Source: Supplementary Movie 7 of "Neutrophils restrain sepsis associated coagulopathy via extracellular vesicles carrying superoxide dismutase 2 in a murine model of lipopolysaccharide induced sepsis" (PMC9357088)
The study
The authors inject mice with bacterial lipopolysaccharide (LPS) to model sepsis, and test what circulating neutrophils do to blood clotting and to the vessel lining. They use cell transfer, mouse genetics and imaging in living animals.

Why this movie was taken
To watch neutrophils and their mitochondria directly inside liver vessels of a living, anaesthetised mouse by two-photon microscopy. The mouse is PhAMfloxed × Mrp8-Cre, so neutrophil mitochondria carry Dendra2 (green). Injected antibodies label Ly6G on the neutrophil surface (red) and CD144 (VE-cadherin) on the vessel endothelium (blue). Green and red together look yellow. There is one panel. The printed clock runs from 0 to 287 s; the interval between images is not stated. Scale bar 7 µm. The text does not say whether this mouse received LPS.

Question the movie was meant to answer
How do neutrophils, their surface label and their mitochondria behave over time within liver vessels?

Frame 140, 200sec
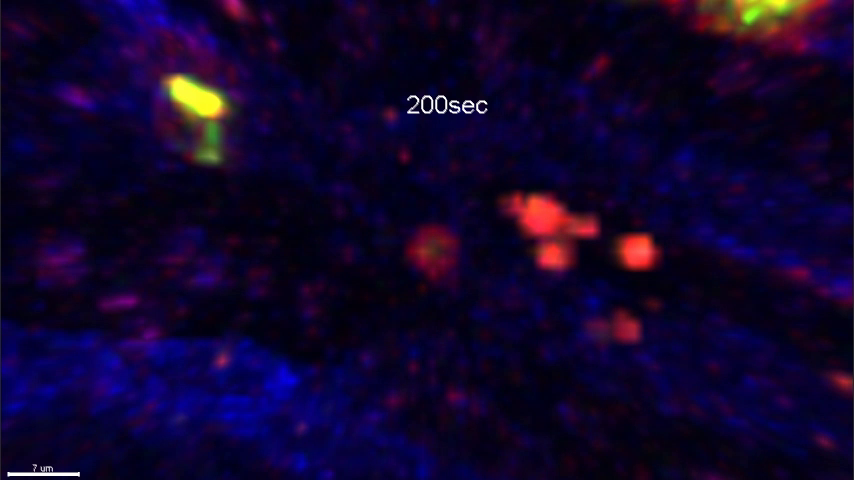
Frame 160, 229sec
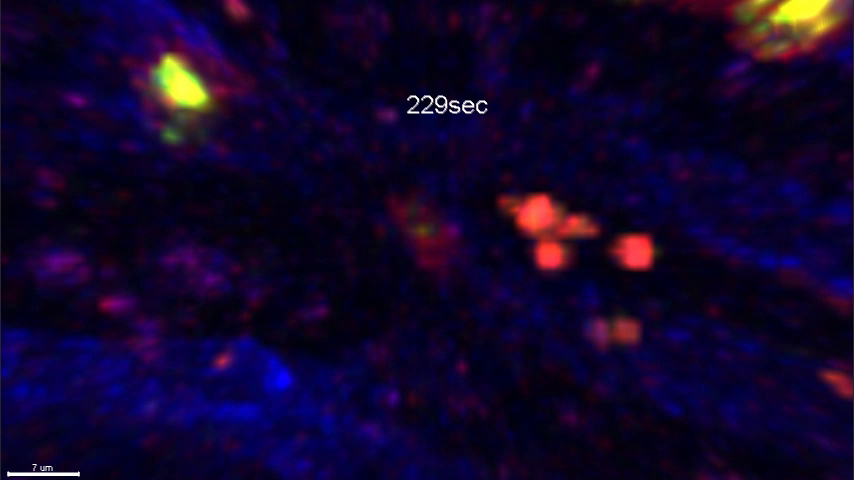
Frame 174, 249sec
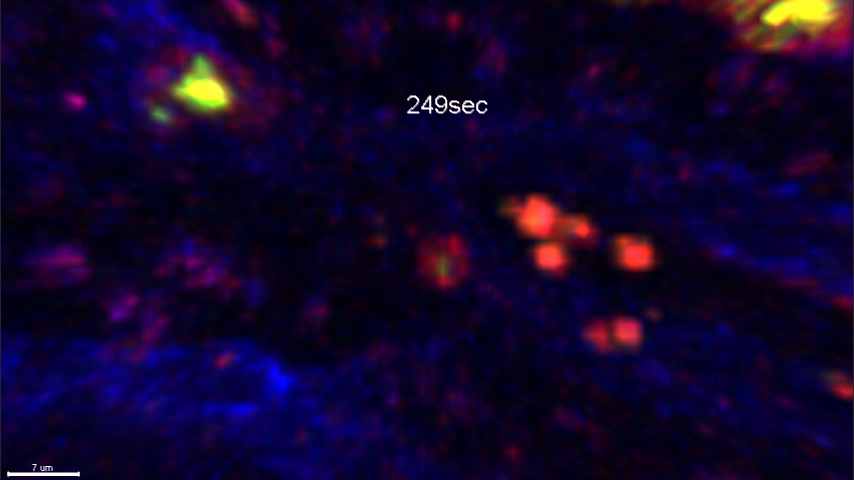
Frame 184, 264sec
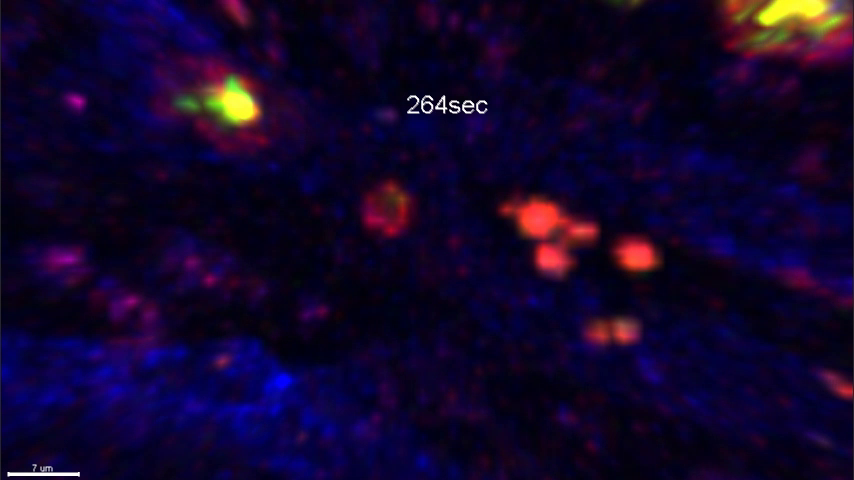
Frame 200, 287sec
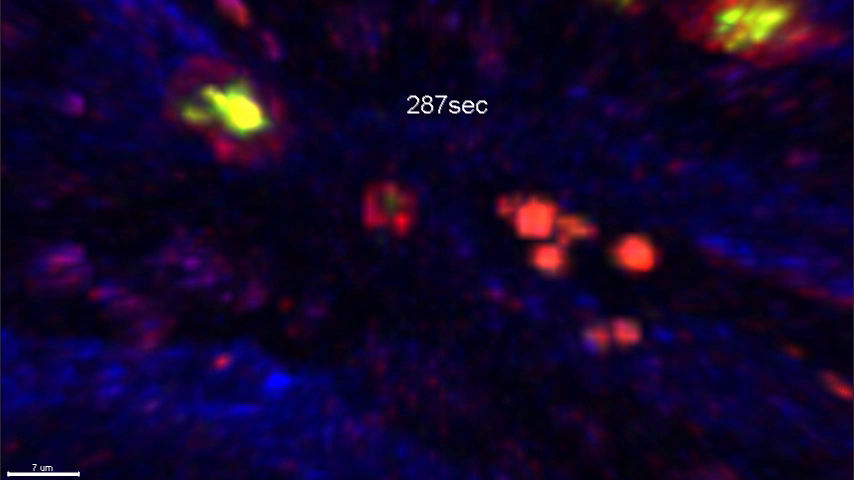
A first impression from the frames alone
The neutrophil and its detached piece approach each other at the same time. Seen: the body makes its first forward excursion at about 225–236 s, just as the neutrophil begins to repolarise. The body then hops toward the neutrophil at 253–264 s while the neutrophil crawls toward the body. The gap shrinks from about 27 to 17 µm, while the fixed Ly6G-bright bodies do not move. Opposed motion argues against simple uniform flow or tissue shift. Inference: an unseen elastic link, a local signal from the fragment that draws its parent back, or coincidence. Attraction of a neutrophil to its own shed fragment would be new to me.

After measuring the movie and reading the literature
Shed piece jumps as the neutrophil turns back
In one mouse liver vessel (one event), a neutrophil slowly turned back toward a piece it had shed, and the piece suddenly jumped about 7 µm toward the cell; no link between them could be seen, and one case cannot show attraction.

This is one event: one neutrophil and one shed piece in one movie. The tests that could prove a cause (flow tracers, depth, membrane imaging, many shedding events) cannot be run here, and the tests of coupling and of a link that could be run came out against them.

Seen. A neutrophil crawls along a liver vessel towing a rounded Ly6G-positive piece about 4-5 µm across. For the first 110 s the piece follows, with a visible tail. The tail thins and is not detectable from 165 s; the piece slips back a few micrometres while the cell pauses, turns back a little, and goes on. The gap peaks near 31 µm at 214 s and ends at 17 µm, while nearby bright bodies and the wall barely move. The approach is therefore real.

It is not a smooth mutual one. The cell turns at about 216 s and crawls back. The piece makes an excursion at 219-239 s, returns by 243 s, and at about 254-258 s switches to a place 7 µm nearer the cell. In 12 steps at 214-270 s the cell approaches in 11 and the piece in 6; over 25 steps after 165 s the two movements are not significantly coupled (r 0.27, p 0.125).

Processing matters. The 200 frames contain 60 images whose noise matches averaging of about three; Movie 6 shows none. The piece seen in two places at once is well explained by a fast switch blurred in time, so the hop was probably much faster than the crawl.

Inferred. The piece was moved passively, by a flow pulse or an anchor letting go, and the cell's reversal was separate. An earlier turn of the cell came with the piece moving away, and one other neutrophil, cut by the frame edge, reverses without a visible fragment. Against this: no pulse was seen, neighbouring bodies stayed still, the piece did not go back after the large hop, and the cell's return does point at it.

An elastic link is the main rival. The path test that finds the early tail (0 of 120 background paths as bright) finds nothing before or after the hop (0.32 and 0.31 of background paths as bright), but a dim or out-of-plane link would escape. Attraction rests on one turn and cannot move the fragment.

The paper uses this movie to show EV release; Fig. 5d stops at 204 s, and the text read does not mention the return. Relatives are detached uropod trails, cells re-entering their own footprints, exosomal LTB4 and tether-break jumps. What is left as new is one unexplained hop and return, a curiosity.

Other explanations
1. Residual elastic membrane link, about 20%. For: a tail is plain at 60-110 s and thin at 120-160 s (curved-path test: 0 of 120 and 7 of 120 (0.06) background paths as bright; on the dimmest-fifth measure 0.00 and 0.01), and the body was towed about 16 µm in the first 110 s. Against: after 165 s the best path, straight or curved within +-2.5 µm, is no brighter than background (fraction of null paths >= real: 0.36 at 165-200 s, 0.53 at 204-220 s, 0.32 at 242-251 s, 0.31 at 264-287 s; straight-line z -0.15 and 0.76). The gap grew 23>31 µm while the body slipped back, and the hop came when a link should be slackening. Windows of 2-3 images are short, and a dim, very thin or out-of-plane link is not excluded.
2. Local signal from the fragment drawing its parent back, about 5%. For: direction of 1 turn. Against: it cannot explain the fragment's own hop; the cell turned before the hop; an earlier turn had no approach; no cue imaged.
3. One shared cause (flow reversal or vessel narrowing acting on both), about 8%. For: similar timing. Against: opposed motions at very different speeds.
4. Identity swap (another body arrives as the old one leaves), about 5%. For: the two sites fade over rather than being connected by a tracked path. Against: similar size, red rim and green centre at both sites.
5. Display, drift or focus artefact as the whole cause, about 2%. For: repeated images, averaging, 3-D rendering. Against: fixed surroundings; the body stays at the new site >=25 s.

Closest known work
Nearest: PMC9357088 (opened): same movie and same release; what is left is the later return and hop, which it does not mention in the text read. PMC7806483 (opened, passages): neutrophil trails from elongated uropods that detach; they attract monocytes, not macrophages; the parent's return is not addressed in the passages read. PMC8257581 (opened, passages): MDCK cells on lines turn back at the edge of their own footprint; same self-attraction idea, but epithelial, hours-long and without a moving fragment. PMC8262914 (opened, passages; republished after the retraction PMC8262912, seen in search only): exosomal LTB4 acts on the same neutrophil and on followers; it aids directionality, not return to a fragment. PMC4928115 (opened, passages): breaking a tether makes a rolling neutrophil jump; similar abrupt release, but the cell jumps, in a flow chamber. PMC8230032 (opened, passages): neutrophil tethers are viscoelastic, about 20 µm long, and lose elasticity. Searches on reversal of intravascular crawling or sinusoidal flow gave no direct match; an absence in 10 searches is not proof.

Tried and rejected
The first body tracker jumped onto a bright fixed body and was replaced. The first kymograph line missed the body. A first noise test used 87 'unique' images including compression re-encodes; redone with the 60 real ones. A 16 px shift from a large blue patch disagreed with the beads and with local short-interval registration and was set aside as unreliable. Tissue motion as cause of the hop: rejected. Movie 6 small-vesicle tracks are unreliable where another bright cell passes, so the kymograph was used; its duplicate rule left 39 images, a looser basis. Added after review: curved-path link test with 120 background paths per window, and step-coupling statistics; neither supports a link or coupled movement.

